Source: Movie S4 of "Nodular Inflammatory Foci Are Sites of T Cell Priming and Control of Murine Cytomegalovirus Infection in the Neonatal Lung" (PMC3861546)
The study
The authors infect newborn mice through the airway with fluorescent reporter murine cytomegalovirus (MCMV) and examine the local immune response, including in nodular inflammatory foci (clusters of infected cells with immune infiltrate).

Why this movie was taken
To view T cells, CD11c+ cells and infected cells together. CD11c-YFP neonates were infected with MCMV-3D (encodes mCherry and the SIINFEKL peptide); 4 days later they received naive CD8+ OTI T cells (SIINFEKL-specific) expressing CFP. One day after transfer, explanted lung slices were imaged live by 2-photon microscopy at 37°C. Red: infected cells; blue: OTI T cells, and also second harmonic signal; yellow: CD11c+ cells (mainly dendritic cells and alveolar macrophages). Z-stacks (150×150×60–160 µm) were taken every 20–30 s. The file has title cards (the first reads "overview") and a 3D surface rendering of the same area. Arrows and brief white highlighting are added by the authors to mark an infected cell and a T cell. A clock and scale bar (10 µm in the last frame) are printed.

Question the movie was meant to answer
How are the T cells, CD11c+ cells and infected cells positioned relative to one another, and how does this change over time?

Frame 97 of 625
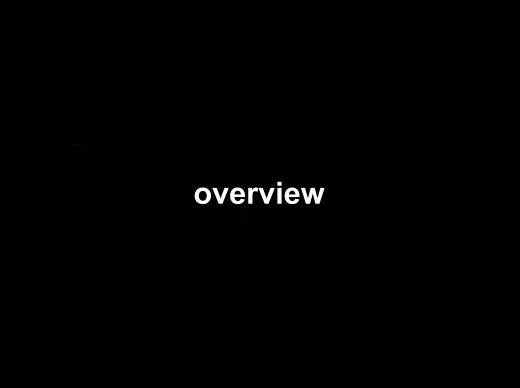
The system is the neonatal mouse lung five days into MCMV infection. The virus entered through the airway, and productively infected cells make mCherry along with the SIINFEKL peptide, so mCherry marks cells expressing viral genes. An infected cell can display SIINFEKL on MHC class I, where the transferred OTI CD8+ T cells, marked by CFP, can recognise it. CD11c-YFP cells, mainly dendritic cells and alveolar macrophages, may take up viral antigen and cross-present it, or become infected themselves. In other tissues, CD8+ T cells crawl at several micrometres per minute and slow or stop when their receptor engages antigen, so stacks every 20–30 s should separate passing contacts from sustained ones.

The OTI cells were naive at transfer one day earlier. The experiment therefore asks whether they gather at infected cells, at CD11c+ cells, or at both, and whether they stay. Contact alone would not show priming or killing, and collagen's second harmonic signal shares the CFP channel, so fixed fibres must be told apart from cells.

This frame is only the "overview" title card. No tissue is visible, so the state of the focus, its cell positions and T-cell motility cannot yet be judged.

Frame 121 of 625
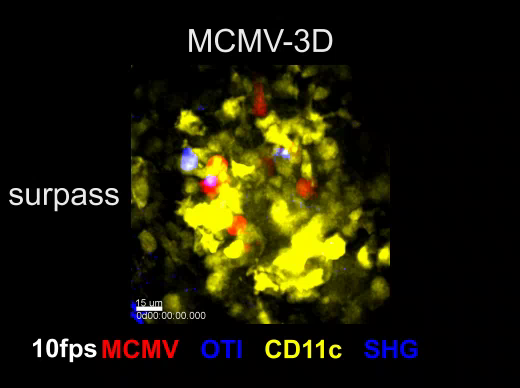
By day five the infected lung has built a focus in which CD11c+ cells far outnumber both virus-expressing cells and T cells. At clock zero, YFP+ cells are packed tightly, some rounded and some with irregular processes, and the brightest merge into clumps tens of micrometres across. This probably mixes macrophages and dendritic cells, but YFP alone cannot separate them.

Only about half a dozen cells or fragments express viral mCherry, scattered among these phagocytes. One rounded infected cell overlaps YFP, so it may be an infected CD11c+ cell, have a YFP+ cell against it, or simply lie at another depth.

Two OTI cells have clearly reached the focus. One compact CFP+ body overlies an infected cell, and a larger one sits within about a cell's width of the infected pair. These positions would permit antigen recognition on an infected cell or on a CD11c+ neighbour, but a single projected time point cannot show true contact or arrest. A fainter, irregular signal among CD11c+ cells deeper in the focus could be a third T cell or collagen, and the patchy signal at the tissue's edge is more likely collagen.

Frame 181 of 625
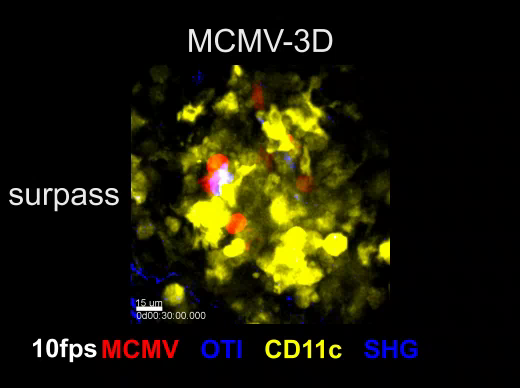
An OTI cell joins the infected pair and then stays with it, the pattern expected if antigen slows a crawling T cell. It first shifts slightly away, then between 5 and 10 minutes elongates and travels roughly 15–20 µm to the pair. From about 9 minutes its CFP overlaps that of the second OTI cell, which keeps its place over the lower infected cell. After about 20 minutes the combined signal separates into two lobes: by 26 minutes one sits beside the upper infected cell and the other reaches the neighbouring CD11c+ cells, before both draw together again by 30. Both T cells therefore remain local for the half hour, probably scanning while tethered, though the projection cannot show whether they share a depth with each other or with the infected cells.

Both infected cells keep their position and mCherry, giving no sign of lysis. YFP over the upper one thins irregularly, returning briefly at 26 minutes and leaving a faint patch by 30, while its mCherry stays bright. That favours a CD11c+ cell moving above or below it over an infected CD11c+ cell. Nearby CD11c+ cells extend processes, and the large clump rearranges and becomes more compact.

The irregular CFP-channel signal beside the upper CD11c+ cells barely moves, so it is more likely collagen than a T cell.

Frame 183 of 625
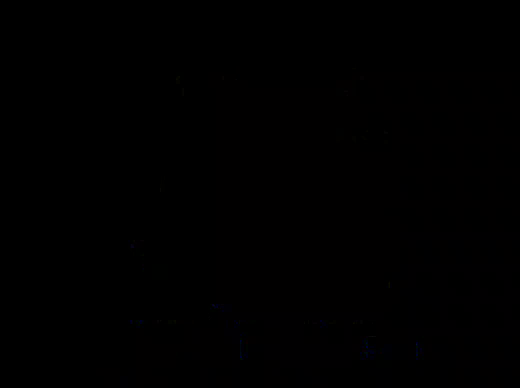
The focus cannot be read here, because the recorded sequence has ended and the movie has cut to black. YFP, mCherry, CFP and the collagen signal vanish together, along with the printed labels, so this is an edit and not infected-cell lysis or T-cell departure.

The last visible state, at 30 minutes, therefore stands. In projection, OTI cells were still held between the infected pair and a CD11c+ neighbour, and both infected cells kept their mCherry. That persistence fits antigen-driven arrest, but half an hour of intact mCherry neither shows killing nor rules out a slower attack. Which partner presents SIINFEKL is also open, since a projection stacks cells from different depths. For the same reason, the weak YFP left over the upper infected cell could be low YFP in that cell or a dim CD11c+ cell above or below it.

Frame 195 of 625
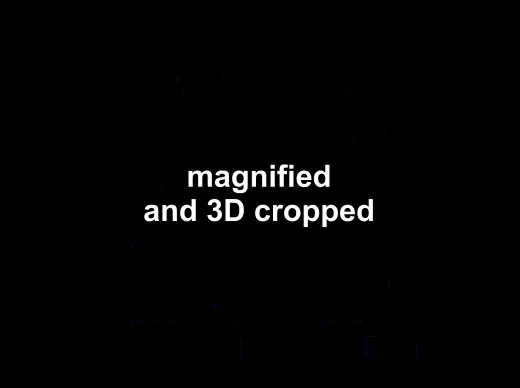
No new biology is visible, because the interval holds only a title card, "magnified and 3D cropped"; the T cells, CD11c+ cells and infected cells remain as last seen at 30 minutes, with OTI cells beside the infected pair.

The card does bear on the open question of which cell the T cells are engaging. If the cropping removes tissue above and below a chosen group of cells, CFP, mCherry and YFP that still touch are less likely to come from cells merely stacked in depth. A T cell held by antigen should then keep a broad, lasting interface with one partner, whereas a passing cell should slide off within minutes. Even a close interface would not reveal whether SIINFEKL is being presented, and cropping can also remove neighbours, so an infected cell or T cell that seems isolated in the next view may still have CD11c+ cells against it.

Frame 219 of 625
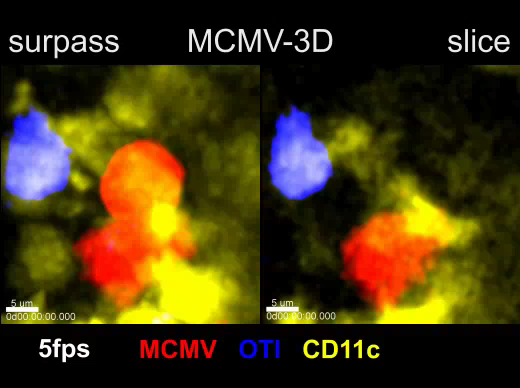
At clock zero again, the OTI cell is close to the infected cells but not yet engaged with the one in the slice, so this replay should show whether it approaches. The T cell, about 10 by 14 µm with a tapered end, is large for a resting naive T cell, which may reflect activation or rendering. In the slice, roughly 8–9 µm separates it from the lower infected cell, while its side meets a dim CD11c+ cell that could be a first partner.

The rounded upper infected cell is absent from the slice, so the two infected cells lie at least partly at different depths. The lower one directly abuts a bright CD11c+ cell, and their mCherry and YFP blend at the border. That could reflect close apposition, uptake of infected material or optical blur.

The cropped volume holds the same infected pair but lacks the compact CFP+ body that overlay the lower cell in the overview, and most of the YFP that covered the rounded one. A second OTI cell and a separate CD11c+ cell therefore lie at depths cut away here. The second T cell was stacked over the infected cell in projection, and the apparent merger of the two T cells was at least largely overlap and not contact.

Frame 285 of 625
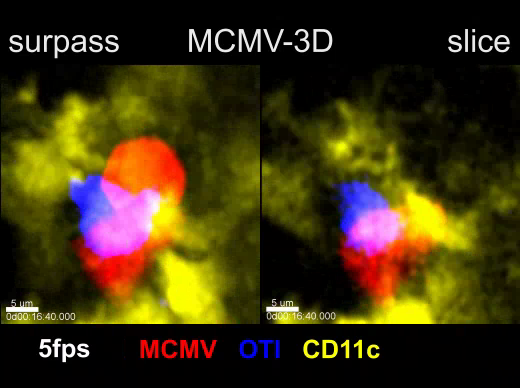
The OTI cell switches from crawling to holding against the lower infected cell, consistent with a T-cell receptor stop signal. It first drifts away, leaving much of its body outside the crop between about 4:40 and 6 minutes. By 8:40 it has polarised to about 20 µm long, its front on the infected cell and its rear still touching the upper CD11c+ cell; the front advanced at roughly 5 µm/min.

Over the next eight minutes the front spreads into irregular protrusions and broadens, while the rear detaches from that CD11c+ cell and the body shortens. Actin remodelling probably drives this change as the cell builds an adhesive interface. CFP and mCherry overlap within the slice, supporting close apposition, though axial blur prevents proof of membrane contact. The front also borders the bright CD11c+ neighbour, so cross-presentation remains possible.

The infected cell keeps its mCherry, with no clear lysis. The second OTI cell of the overview lies outside this cropped depth, so the engagement seen here is the work of one T cell, while the other stays near the pair at a different depth.

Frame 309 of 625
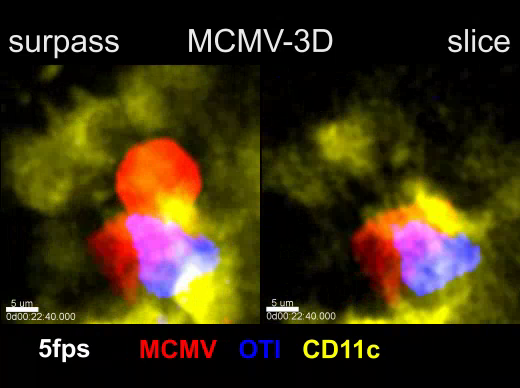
The OTI cell keeps its contact but crawls across the infected cell instead of arresting at one spot, more like a mobile scanning contact (a kinapse) than a fixed synapse. Its rear stretches briefly, then retracts by 18:40. Over the next minute its front advances roughly 5–7 µm to the infected cell's far side. CFP–mCherry overlap broadens until about 21:40, then shrinks as the body moves beyond the infected cell, between the bright CD11c+ neighbour and another below. Actin-driven protrusion and rear contraction probably power this, with antigen signalling perhaps slowing net travel to about 2 µm/min.

The infected cell also reshapes, its mCherry arching over the T cell toward the bright CD11c+ cell; the T cell may indent it or slide past at a slightly different depth. mCherry persists, without clear lysis. Contact with CD11c+ cells keeps cross-presentation possible.

My earlier "stop signal" was too strong: the T cell stays with the group but remains motile.

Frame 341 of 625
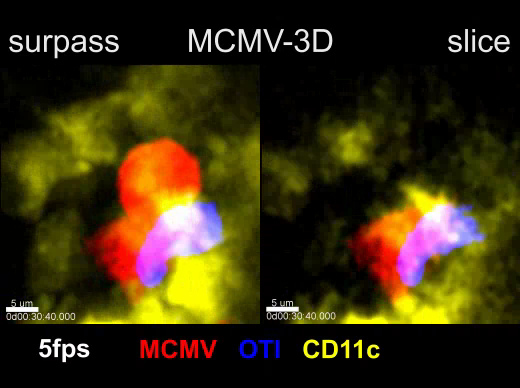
The OTI cell samples two CD11c+ cells in turn while keeping part of its body against the lower infected cell, strengthening the mobile-scanning reading. Until about 27:40 it rounds up and shifts toward the lower CD11c+ cell, where CFP and YFP overlap strongly. It then reverses: within three minutes its front extends roughly 10–15 µm along the infected cell to the upper bright CD11c+ cell, ending in ragged protrusions, while its rear thins and leaves the lower partner. Repolarised actin protrusion probably drives this turn, with adhesion or antigen signals keeping the T cell local. Which cell presents SIINFEKL remains unresolved.

The infected cell keeps its mCherry and closes around the space the T cell vacates, showing no lysis. Its mCherry and the bright YFP blend along a shared arch that reshapes together, so I should add that the "CD11c+ neighbour" may be part of one infected CD11c+ cell, though a tightly attached phagocyte or optical blur would look similar.

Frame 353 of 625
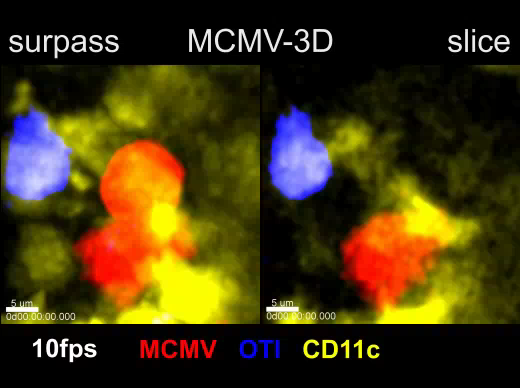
The clock returns to zero for a faster replay, so the OTI cell has not left the infected cells; this is the same pre-contact state seen earlier. Setting it against 30:40 shows the net outcome: the T cell's centre has moved only about 25 µm, just under 1 µm/min, although its front reached roughly 5 µm/min while approaching. Its turns and shape changes therefore produced local searching rather than passage through the focus, which fits retention by antigen, adhesion or both.

The lower infected cell begins compact, with mCherry extending into the space that the T cell later overlaps, and ends arched around it. The T cell probably deforms it, though stacking within the slice's depth could look similar. The bright CD11c+ cap adjoins this infected cell at both times, making a chance encounter less likely but still allowing either a firmly attached phagocyte or one infected CD11c+ cell. Both infected cells retain mCherry, so there is still no evidence of lysis.

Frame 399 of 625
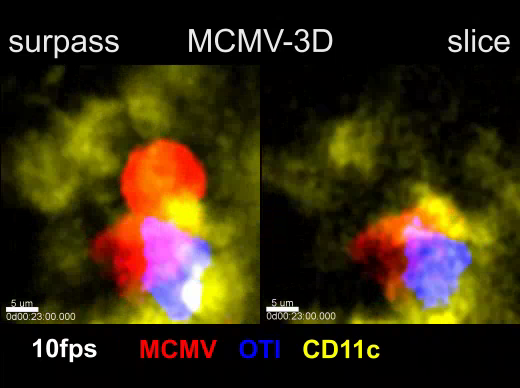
This faster replay covers the same episode and supports a mobile contact: the OTI cell repolarises, holds the lower infected cell for several minutes, then slides across it. After drifting in and out of the crop, farthest away at about 5 minutes, it elongates by 8 minutes, its rear touching the upper CD11c+ cell and its front reaching the border of the rounded infected cell in projection. By 12 minutes it has a broad front over the lower infected cell and a trailing uropod. It stays there through 19 minutes, apart from a brief stretch of its rear near 17, then moves roughly 8 µm to the far side by 23 minutes, where it also overlaps a CD11c+ cell.

I should qualify my statements that the lower infected cell simply kept its mCherry: in the slice, its body looks dimmer and reshaped from 12 minutes onward, while the rounded infected cell stays bright. Displacement out of the slice by the T cell is the likeliest cause; uneven bleaching or early membrane leakage is possible. mCherry still persists, so killing is not shown.

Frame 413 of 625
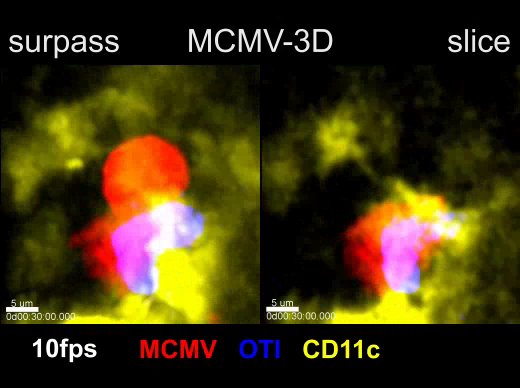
The OTI cell turns back into the infected cell rather than leaving, so its crawling again becomes local search. Until 28 minutes it stays rounded, about 11 µm across, between the lower infected cell and the CD11c+ cell below. Within two minutes it then pushes a front about 4 µm up under the infected cell's arch and a branch several micrometres sideways beneath the bright CD11c+ cap, while its rear narrows. This fast phase probably reflects renewed actin protrusion, with antigen or adhesion limiting escape. The share of the T cell that clearly overlaps mCherry in the slice rises from about a third at 23 minutes to more than half at 25, almost disappears at 27, and reaches about two-thirds by 29–30. The T cell thus indents the infected cell or lies just above or below it, and the contact is not a steadily growing one.

The lower infected cell's mCherry in the slice brightens by 26 minutes, dims at 27 and recovers by 28. Such quick reversals make bleaching or membrane leakage unlikely causes of its earlier dimming; movement in depth fits better. Both infected cells remain mCherry+, without visible lysis, and the cap remains attached.

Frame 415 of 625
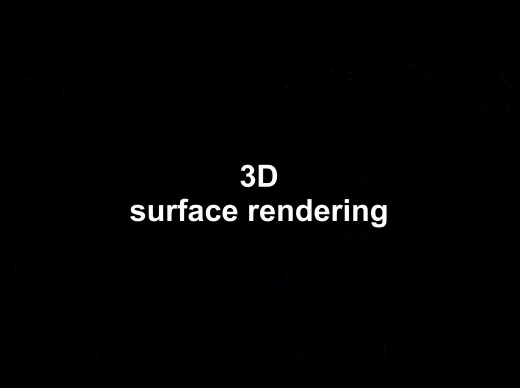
The cells cannot be followed here, because only a title card, "3D surface rendering", fills the interval. The last visible state, at 30 minutes, therefore stands: the OTI cell was bent around its partners, with one part overlapping the lower infected cell and a branch reaching beneath the CD11c+ cap, and both infected cells still held mCherry.

In that state, a large CD11c+ cell filled the T cell's concave side in the projection but was mostly missing from the slice, so it probably lies at another depth and may not be a true partner.

Rendered surfaces could show whether the T cell indents the infected cell or passes over or under it, and whether the cap is a separate phagocyte. Because each surface depends on an intensity threshold and axial blur stretches cells in depth, touching surfaces would support close apposition, but not antigen recognition or killing.

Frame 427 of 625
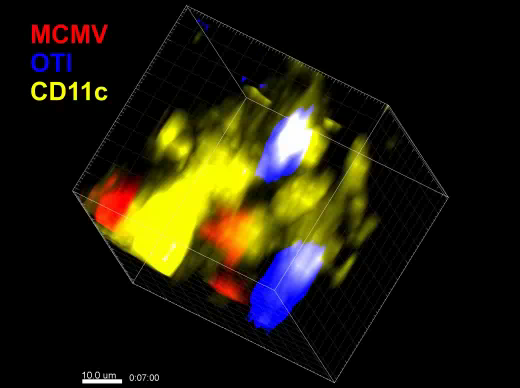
The T cells sit among both possible antigen sources, and depth now separates cells that looked merged. At 7 minutes, during the approach seen earlier, this tilted volume holds two OTI cells. The nearer one, probably the cell followed through its approach, borders a small mCherry+ body. The other lies among CD11c+ cells, with a gap of roughly 10 µm from the nearest mCherry in this view. It is offset from the central infected cell along the axis on which every cell looks stretched, probably the depth axis, so it is probably the T cell that seemed to sit on the lower infected cell in the overview. The first arrangement would allow recognition on an infected cell; the second would allow cross-presentation, but neither reveals signalling.

A large CD11c+ cell lies between two mCherry+ regions and abuts one. The central infected cell blends with YFP on one flank, so a CD11c+ infected cell and an attached phagocyte both remain possible. The small mCherry+ body lies against the floor of the volume and may be the cut edge of the rounded infected cell. Axial blur probably causes most of the stretching, so length here does not show polarisation.

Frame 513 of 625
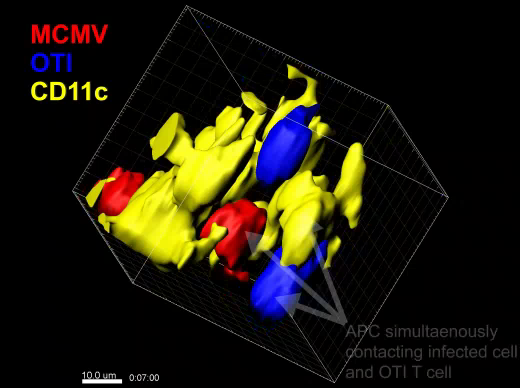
The biological clock stays at 7 minutes, so no cell moves; what changes is how the contacts can be read. The CD11c+ cells form a possible bridge between virus and T cell: one lies along the side of the central infected cell while its lower end overlaps the nearer OTI cell, the triad the authors point out. Such a cell could take up infected material and cross-present SIINFEKL, but uptake and presentation are not shown.

A second CD11c+ cell, or cluster, sends a slender process about 8 µm long onto the infected cell's face, probably sampling it. The other OTI cell remains nested among CD11c+ cells.

The drawn boundaries favour separate phagocytes around the infected cell, yet YFP inside the mCherry surface would be hidden. The surface also omits some dim mCherry that bordered the nearer OTI cell, so direct T-cell recognition of the infected cell remains possible. One view cannot establish membrane contact.

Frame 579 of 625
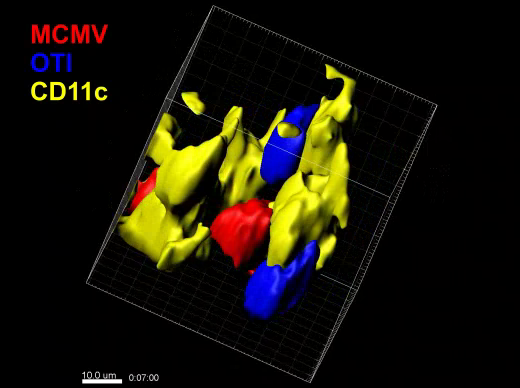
The cells are still held at 7 minutes, so the new angle tests the contacts rather than showing movement. The proposed bridge survives it: the CD11c+ cell still lies along the infected cell's flank, and its lower end still meets the nearer OTI cell, which has a grooved, two-lobed surface beside it. Agreement between angles makes chance alignment less likely and fits a phagocyte placed to take up viral antigen and cross-present SIINFEKL, though neither step is shown.

The main infected body and this T cell remain separated by a few micrometres, but a small mCherry+ fragment lies at the T cell's edge, so direct recognition is still possible.

The other OTI cell stays between CD11c+ cells, and a YFP+ patch now overlies it, either in contact or simply nearer the viewer.

I should weaken my claim that a slender process lay on the infected cell's face: from here its tip only reaches the cell's edge, so sampling is uncertain.

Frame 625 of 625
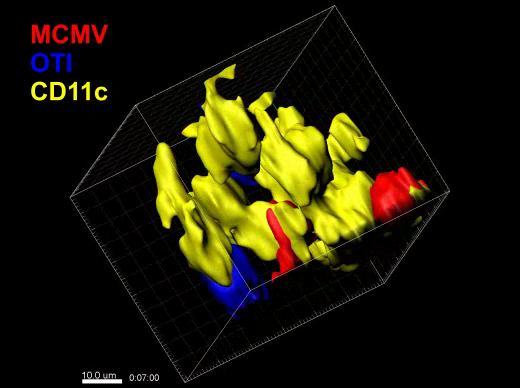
The cells remain held at 7 minutes, so turning the volume adds position, not movement, and it separates the two T cells from the infected cell in different ways. The other OTI cell shares the central infected cell's lateral position but lies roughly 28 µm from it in depth, centre to centre, so its apparent seat on an infected cell in the overview was stacking. It lies instead against a large CD11c+ cell before becoming mostly hidden. The nearer OTI cell, the one followed earlier, is at about the infected cell's depth but some 20 µm to its side.

From the far side, CD11c+ surfaces cover most of the central infected cell, leaving mCherry visible mainly as a strip and along edges between YFP+ lobes. Phagocytes may be wrapping the cell, but mCherry emerging through YFP also fits an infected CD11c+ cell or blurred, overlapping signals, so this weakens my preference for separate phagocytes.

The nearer OTI cell still meets the lower end of a CD11c+ cell, while a gap of several micrometres separates it from the visible mCherry here. My single-cell "bridge" now looks less secure: a cleft partly divides the YFP+ part touching the T cell from that around the infected cell, so two adjoining CD11c+ cells may form it. The focus thus places T cells where direct recognition or cross-presentation could occur, but shows neither antigen transfer nor killing.

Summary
Five days into infection, the neonatal lung holds a focus where many CD11c+ cells surround a few mCherry+ infected cells and fewer OTI T cells. Infected cells can show SIINFEKL directly on MHC class I, although MCMV evasion proteins hinder direct recognition, and CD11c+ cells might cross-present it (reviewed in PMC6719013); either could keep an OTI cell nearby.

Two OTI cells stay near one infected pair for the 30 minutes recorded. The followed one first drifted away, then by 8:40 stretched from a CD11c+ cell to the lower infected cell, its front advancing at roughly 5 µm/min. By about 17 minutes it had shortened and spread there. It slid across the infected cell by about 20–23 minutes, overlapped a CD11c+ cell below, and after about 28 minutes turned back, extending along the infected cell toward the bright CD11c+ cap by 30:40. Actin-driven crawling, restrained by antigen or adhesion, probably explains this local search. The second overlay the lower infected cell in projection but, at 7 minutes, lay roughly 28 µm from it in depth, against CD11c+ cells. Both infected cells kept mCherry, with no visible lysis.

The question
The movie answers partly. T cells, CD11c+ cells and infected cells form a close cluster within a CD11c+-rich focus (frames 121–181). One OTI cell approaches the lower infected cell, stays beside it for roughly 20 minutes and remains motile, overlapping CD11c+ cells as it moves (frames 219–341, replayed in 353–413). A second OTI cell also stays local, at a depth removed from the cropped view, so its overlap with the infected cell is stacking. The infected cells stay in place, although the lower one changes shape. At 7 minutes, the followed OTI cell meets CD11c+ cells bordering an infected cell (frames 427–625), but whether one or two CD11c+ cells link them is unclear. Optical blur and surface thresholds leave membrane contact unproven. In the paper's companion Movie S1, foci of the virus without SIINFEKL hold one or two OTI cells in view against about 9–16 with it, so antigen probably drives accumulation; that does not show that antigen governs this particular contact.

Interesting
1. The OTI cell crawls while staying with its partners, suggesting a mobile scanning contact (a kinapse) rather than a fixed synapse. In lymph nodes, such motile contacts prevail after low-dose viral infection (PMC6743022). Confidence is moderate for the behaviour and low for antigen as its cause here. Imaging OTI calcium signals with MCMV lacking SIINFEKL, or with MHC class I blocked, would test this.

2. The lower infected cell's mCherry and the bright YFP cap reshape together and stay joined. This could be one infected CD11c+ cell, or a phagocyte attached to or engulfing infected material. Confidence is moderate for the association and low for its identity. Membrane labelling with correlative electron microscopy, plus viral-transcript detection in sorted YFP+ cells, would separate these.

3. The infected cell keeps its mCherry despite prolonged T-cell proximity, so the T cell may not yet be an effector, the infected cell may resist killing, or killing may take longer than 30 minutes. Naive adult T cells given to MCMV-infected neonates became poorly cytotoxic CD8+ effectors in later work (PMC13128127), which would fit the first. Confidence is high that no lysis is visible and low for any cause. Longer imaging with a caspase or membrane-integrity reporter, comparing naive with effector OTI cells, would help.

